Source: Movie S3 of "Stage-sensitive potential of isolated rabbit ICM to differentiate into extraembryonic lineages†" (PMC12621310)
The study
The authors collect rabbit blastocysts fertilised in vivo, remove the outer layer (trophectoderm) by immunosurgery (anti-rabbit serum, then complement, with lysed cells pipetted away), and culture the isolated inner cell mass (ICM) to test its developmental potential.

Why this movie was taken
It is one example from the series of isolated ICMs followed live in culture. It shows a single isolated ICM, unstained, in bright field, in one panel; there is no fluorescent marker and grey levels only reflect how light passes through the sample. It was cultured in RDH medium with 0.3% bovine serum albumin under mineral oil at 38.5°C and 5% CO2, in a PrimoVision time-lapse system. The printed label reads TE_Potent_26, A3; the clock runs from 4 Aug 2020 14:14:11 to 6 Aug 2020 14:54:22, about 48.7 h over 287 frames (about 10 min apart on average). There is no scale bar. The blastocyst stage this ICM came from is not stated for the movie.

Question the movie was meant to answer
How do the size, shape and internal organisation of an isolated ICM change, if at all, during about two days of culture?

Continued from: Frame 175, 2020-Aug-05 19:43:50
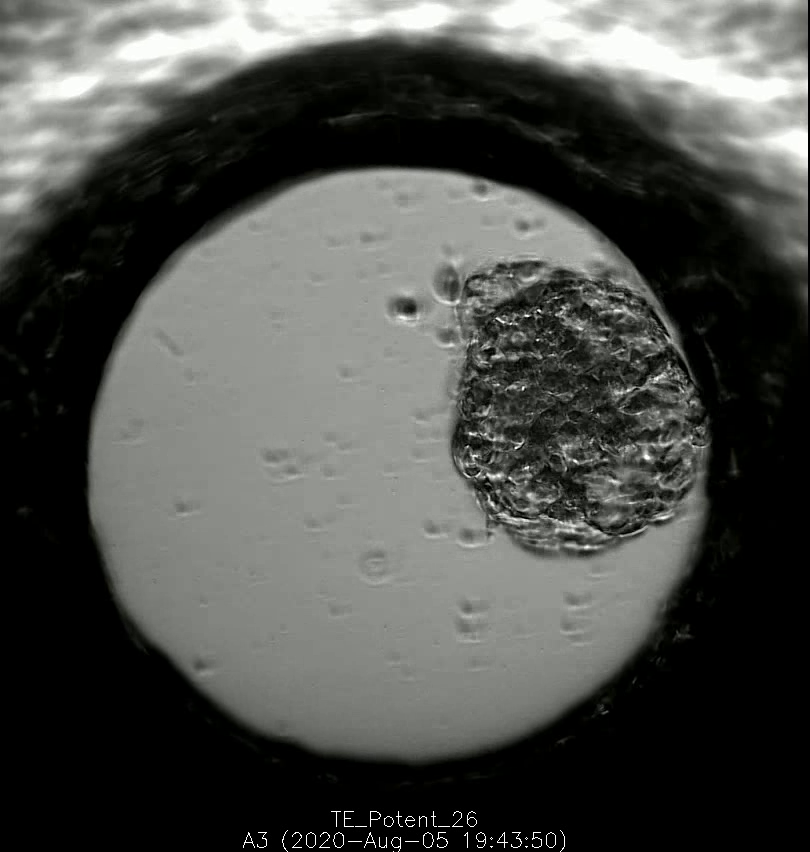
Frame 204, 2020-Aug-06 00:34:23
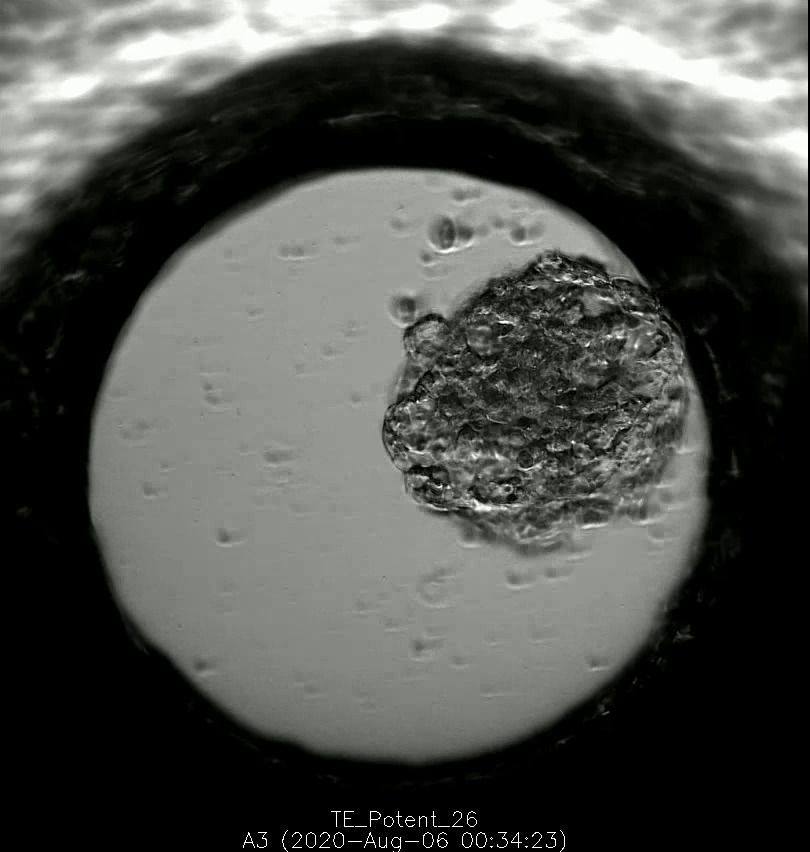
The ICM first contracts, then enlarges steadily while a pale, vesiculated rim spreads around its dense core. From 19:54 the upper cap crumples, and by 20:24 the profile has lost about one-fifth of its area, with the largest step in the ten minutes after 20:14. The dense core does not shrink, so it is the pale rim that is lost, as expected if its fluid drained while the outer cells drew in. By 20:34 the mass is compact and lobed, and the cap is a small bump.

It then widens through four hours, ending about one-quarter broader and one-fifth taller than at 20:34, a more sustained gain than the earlier swings. The core again keeps or slightly loses area, so most of the gain is rim: fluid uptake or loosening fits better than added core cells, although proliferation or flattening may contribute. Rounded, clear units crowd the rim by 22:03, and a smooth contour bounds much of it by 22:54. At 23:43 a thin-walled blister lifts from the upper side, with clear vesicles beside it; by 00:34 one flank vesicle remains.

The pale zone now surrounds roughly three-quarters of the core, so fluid seems to be gathering in a ring of compartments between an outer layer and the core. Swollen, dying cells could resemble single vesicles, and no undivided cavity is visible after 34 hours.

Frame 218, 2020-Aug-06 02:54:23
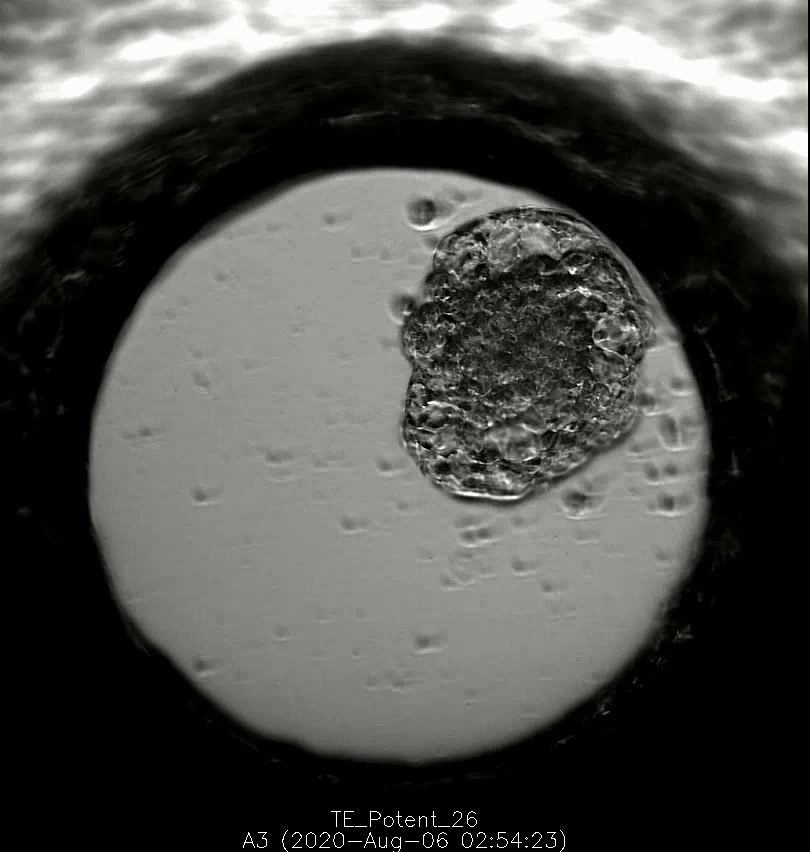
The ICM abruptly contracts and then re-forms a fluid-like rim, which suggests that its outer layer can hold fluid but cannot yet keep it. Until 01:34 it stays broad, with clear vesicles and a pale zone around the core. By 01:43, a single ten-minute step, the profile has lost about one-fifth of its area and looks more uniformly dense. The dense core keeps its area through the step, so almost all of the loss is pale rim. That is too fast for a change in cell number, so much of the previous gain was probably reversible fluid uptake rather than proliferation. Leaking junctions, contraction of surface cells, or both could explain it, with rolling perhaps contributing. Blastocysts behave alike: they contract quickly and re-expand, and in human embryos repeated contraction goes with sparser trophectoderm cells (PMC6334947).

The mass remains compact at 02:03. A pale rim returns by 02:34, and by 02:54 it encircles most of the dense core: a smooth, thin-walled dome caps the upper pole, a rounded vesicle sits on the wall-side flank, and paler spaces lie below. This halo is the best sign so far of fluid held between an outer layer and the core. It is still textured and divided, so a single open cavity is not established, and the identity of its covering cells remains unknown.

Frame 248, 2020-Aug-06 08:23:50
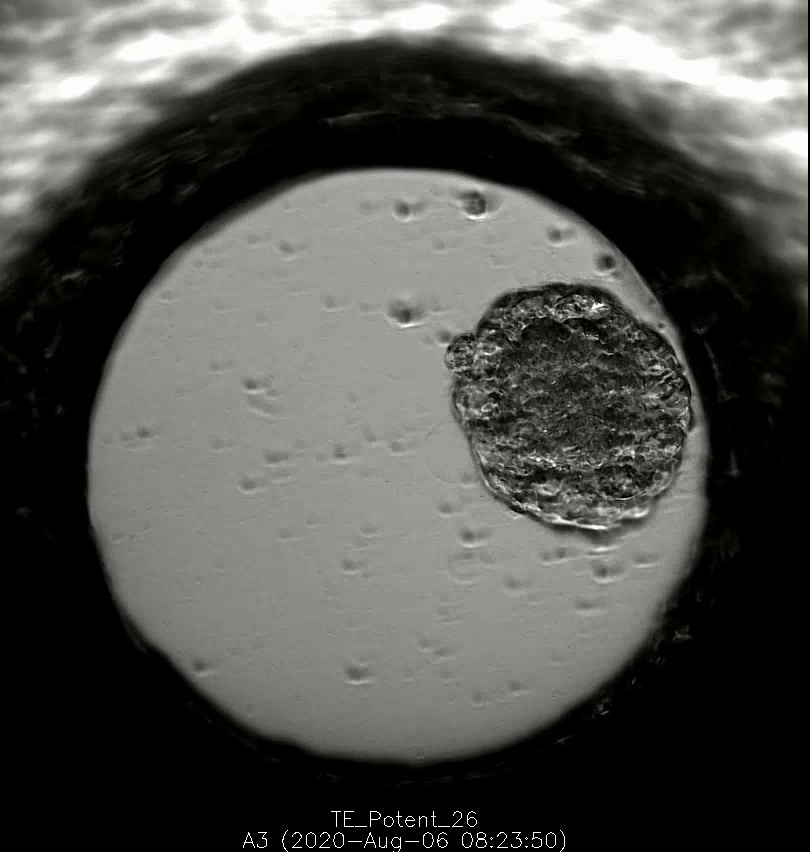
The ICM repeats its cycle of swelling and sudden contraction, and this collapse is the largest in the movie. The smooth cap at the upper pole is gone by 03:43, while a blurred, slack fold hangs from the lower flank; the cap may have leaked, or rolled out of view. The pale rim nevertheless persists around the dense core, and the mass stays swollen for about four hours, broad and loose-edged by 05:54.

Between 07:03 and 07:14 its profile loses one-third of its area, shrinking by nearly one-fifth in each direction while staying almost in place. A roughly spherical mass would thereby lose close to half its volume. The dense core keeps its size, so what disappears is the rim. Neither cell loss nor rolling explains that in ten minutes; fluid escaping from a space around the core does, whether the outer layer leaked, its actomyosin contracted, or both.

By 07:34 a thin, smooth contour wraps much of the compact core, suggesting that surface cells remain joined as a sheet. Refilling starts at once: by 08:23 the profile has regained nearly one-fifth of its contracted area, with a textured rim and a small side lobe. After 42 hours the fluid still appears to surround the core rather than open one clear, eccentric cavity.

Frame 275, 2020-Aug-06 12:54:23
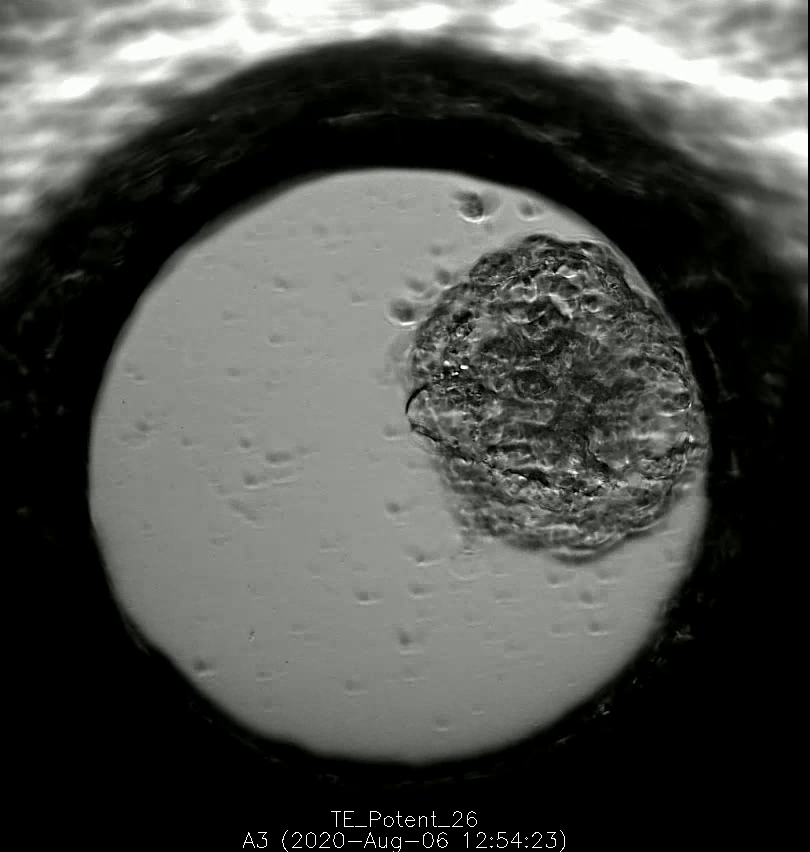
The ICM is refilling, this time for about four and a half hours without a visible collapse. Its profile enlarges from 08:23 onward by nearly half in area, about one-quarter in each direction. The side lobe persists at 09:14, then is lost into a broadly lobed flank by 09:54. By 10:14 the dense core is ringed by a pale, textured rim; from 10:34 the core becomes smaller and less sharply set off, so the mass is loosening inward as well as at its surface. Fluid is probably spreading between cells beneath a covering that holds better than before; flattening could also thin the core, and proliferation may add to the gain.

A rounded, thin-walled compartment forms on the flank away from the wall by 10:14, is clear at 10:54 to 11:14, and keeps recurring at the same place, textured or shallow in some views, until it bulges out again at 12:54. This is more lasting than the earlier blisters, so it is probably lined by well-joined cells. A sharp seam runs from it across the lower mass, perhaps a sheet's fold or a compartment's edge. The lower margin lies partly out of focus, and cellular texture still fills the profile, so a single blastocoel-like cavity remains unproven after nearly 47 hours.

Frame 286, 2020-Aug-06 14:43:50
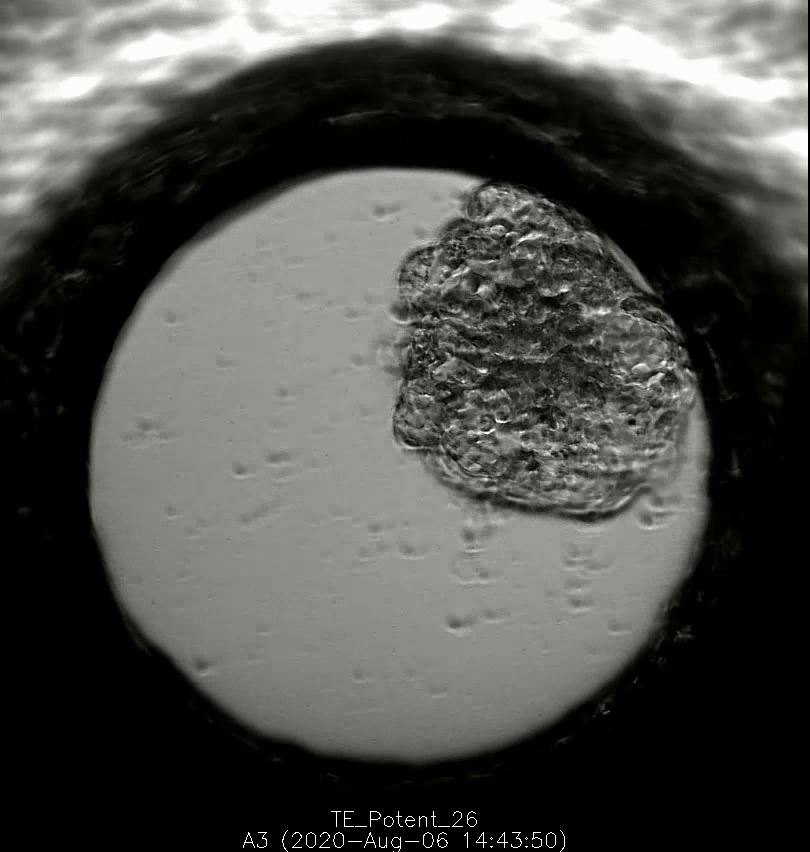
The ICM drains partly and refills, ending only slightly larger, and its fluid still appears to sit in separate pockets. Between 13:34 and 13:43 its profile loses about one-tenth of its area and darkens, a smaller version of the earlier sudden contractions. An arc under the upper pole at 13:14 and a pale patch at 13:34 are gone by 13:54, so some spaces near the upper pole probably emptied. It then re-expands by about one-sixth up to 14:43.

The compartment on the flank away from the wall outlasts this contraction. It is shallow at 13:14, double-contoured at 13:34, and a rounded vesicle from 13:54, still clear at 14:14 and 14:33. A space that stays filled while the rest of the mass shrinks is probably sealed off from its neighbours and lined by joined cells, and a short-lived bleb becomes unlikely. By 14:43 that region looks like a textured lobe, after only ten minutes, which may be a change of focus or face as much as drainage.

After 14:03 the ICM slides along the wall and shows a second flank lobe and a smooth lower contour, though rolling may have exposed these. After about 48.5 hours, it remains cohesive and vesiculated, with an outer layer of unresolved lineage and no undivided blastocoel.

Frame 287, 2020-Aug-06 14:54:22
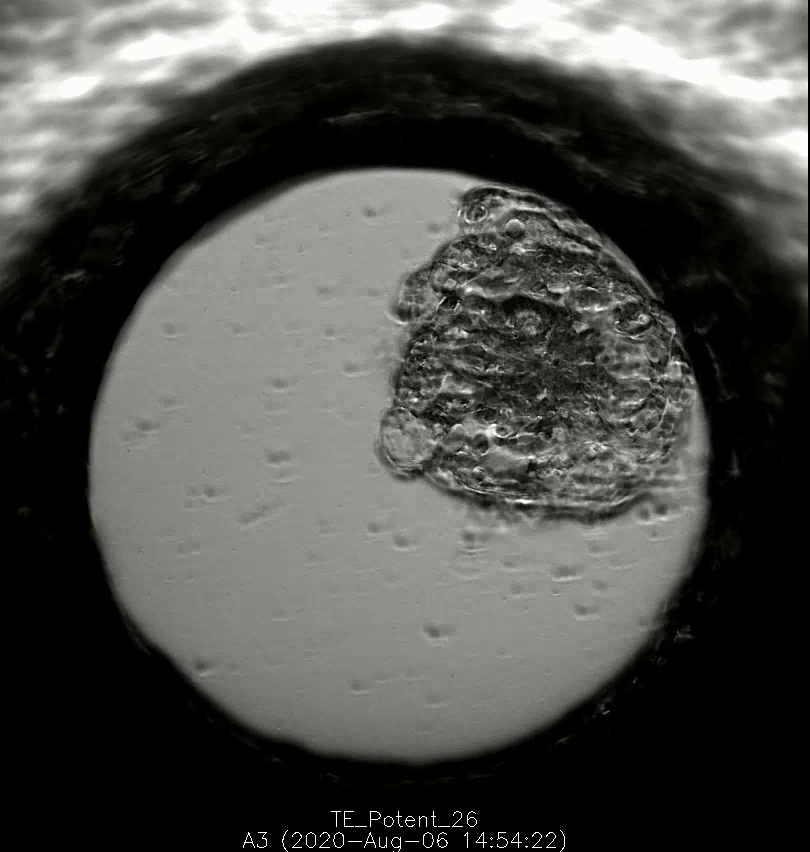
The ICM ends the movie swollen, with what is probably fluid held in a pale, compartmented rim around a denser core. In these last ten minutes the lower lobe on the flank away from the wall changes from a textured bulge into a paler, rounded vesicle with a thin double contour. It already looked like this at 14:33, so the textured view at 14:43 was probably a passing change of focus or orientation, or a brief drainage, rather than a vesicle now filling for the first time. The smaller lobe above it stays textured but stands out more from the flank.

The profile is at its largest, only a few percent above the previous view and about three and a half times its area at the start. A dense core is again visible, smaller than in the first swollen states, with a pale rim around most of its circumference and a seam and small vesicles beneath the upper pole. The rim therefore reads as a halo of linked or separate compartments between an outer layer and the core. After 48.7 hours, the ICM remains cohesive and appears able to trap fluid beneath its surface cells, but it has not opened one clear, blastocyst-like cavity, and bright field cannot show whether those cells are trophectoderm or primitive endoderm.

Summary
The inner cell mass (ICM) stayed cohesive without its trophectoderm and changed from a small, solid mass into a large one with a dense core inside a pale, compartmented rim. It drew in its side lobe within about half an hour (14:14 to 14:44, 4 Aug), probably through adhesion and cortical tension. Until about 07:14 on 5 Aug its surface was remodelled into bulges and domed lobes, with little growth. It then enlarged while its centre darkened. Pale, thin-walled compartments appeared from 09:34, and several lined the rim by 15:34.

From then on the ICM swelled slowly and contracted suddenly: about 17:03 to 17:34 and 19:54 to 20:24 on 5 Aug, then 01:34 to 01:43, 07:03 to 07:14 and, partly, 13:34 to 13:43 on 6 Aug. After each it refilled, and it ended at its largest. In the sharpest contractions the rim was lost while the dense core kept its area, so the rim probably held fluid beneath joined surface cells. Rolling hides the fate of most individual pockets, and no marker identifies the outer cells.

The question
The movie answers the question for size, shape and gross organisation, not for lineage. The ICM's profile roughly doubles in width and height and gains about three and a half times its area (14:14, 4 Aug to 14:54, 6 Aug). Flattening prevents a reliable volume estimate. Until the morning of 6 Aug the core stays nearly constant in area, so most growth after 09:14 on 5 Aug is rim, probably largely fluid, although proliferation is not excluded. Shape changes from compact and notched (14:14) to lobed (02:34, 5 Aug), then irregular with outgrowths (15:54) and flank lobes (final frame).

Internally, a uniform mass becomes a core surrounded by a pale rim, clearest at 02:54 on 6 Aug. This is best read as cavitation in a halo around the core, divided into compartments, not as one eccentric blastocoel. Another isolated ICM filmed in the same study did open one large, clear cavity and also collapsed and refilled, so fluid collection is within the reach of rabbit ICMs. It does not prove trophectoderm: in mouse, late ICMs covered by primitive endoderm can form cavities too (PMC5680175). Whether this ICM remade trophectoderm is therefore open.

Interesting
1. The ICM contracts far faster than it enlarges, losing one-third of its profile in about ten minutes (07:03 to 07:14, 6 Aug) while its core keeps its size. Leaky junctions or actomyosin contraction could expel the fluid. I am sure of the contraction, fairly sure that fluid left the rim, and unsure of the trigger. Fluorescent dextran leakage, ZO-1 staining and blebbistatin would help separate causes, and ouabain would test whether refilling needs Na⁺/K⁺-ATPase.

2. Fluid rings the core in pockets instead of pooling on one side, and one flank compartment apparently lasts from 10:14 to about 14:33 on 6 Aug, through a partial contraction. Separately sealed patches may fail to connect, or strong adhesion to the core may keep the spaces apart. Confidence is moderate for compartments and low for their lineage. Three-dimensional membrane imaging, with CDX2, GATA3, SOX17 and SOX2 staining, would distinguish trophectoderm, primitive endoderm and swollen cells.

3. Bodies gather around the ICM, and an elongated one lifts off its upper flank (about 17:14 to 18:03, 5 Aug). They could be complement-damaged cells, ongoing extrusion or debris. Detachment is likely, cell death uncertain. Viability dye, cleaved caspase-3 staining and mechanically isolated ICM controls would test this.

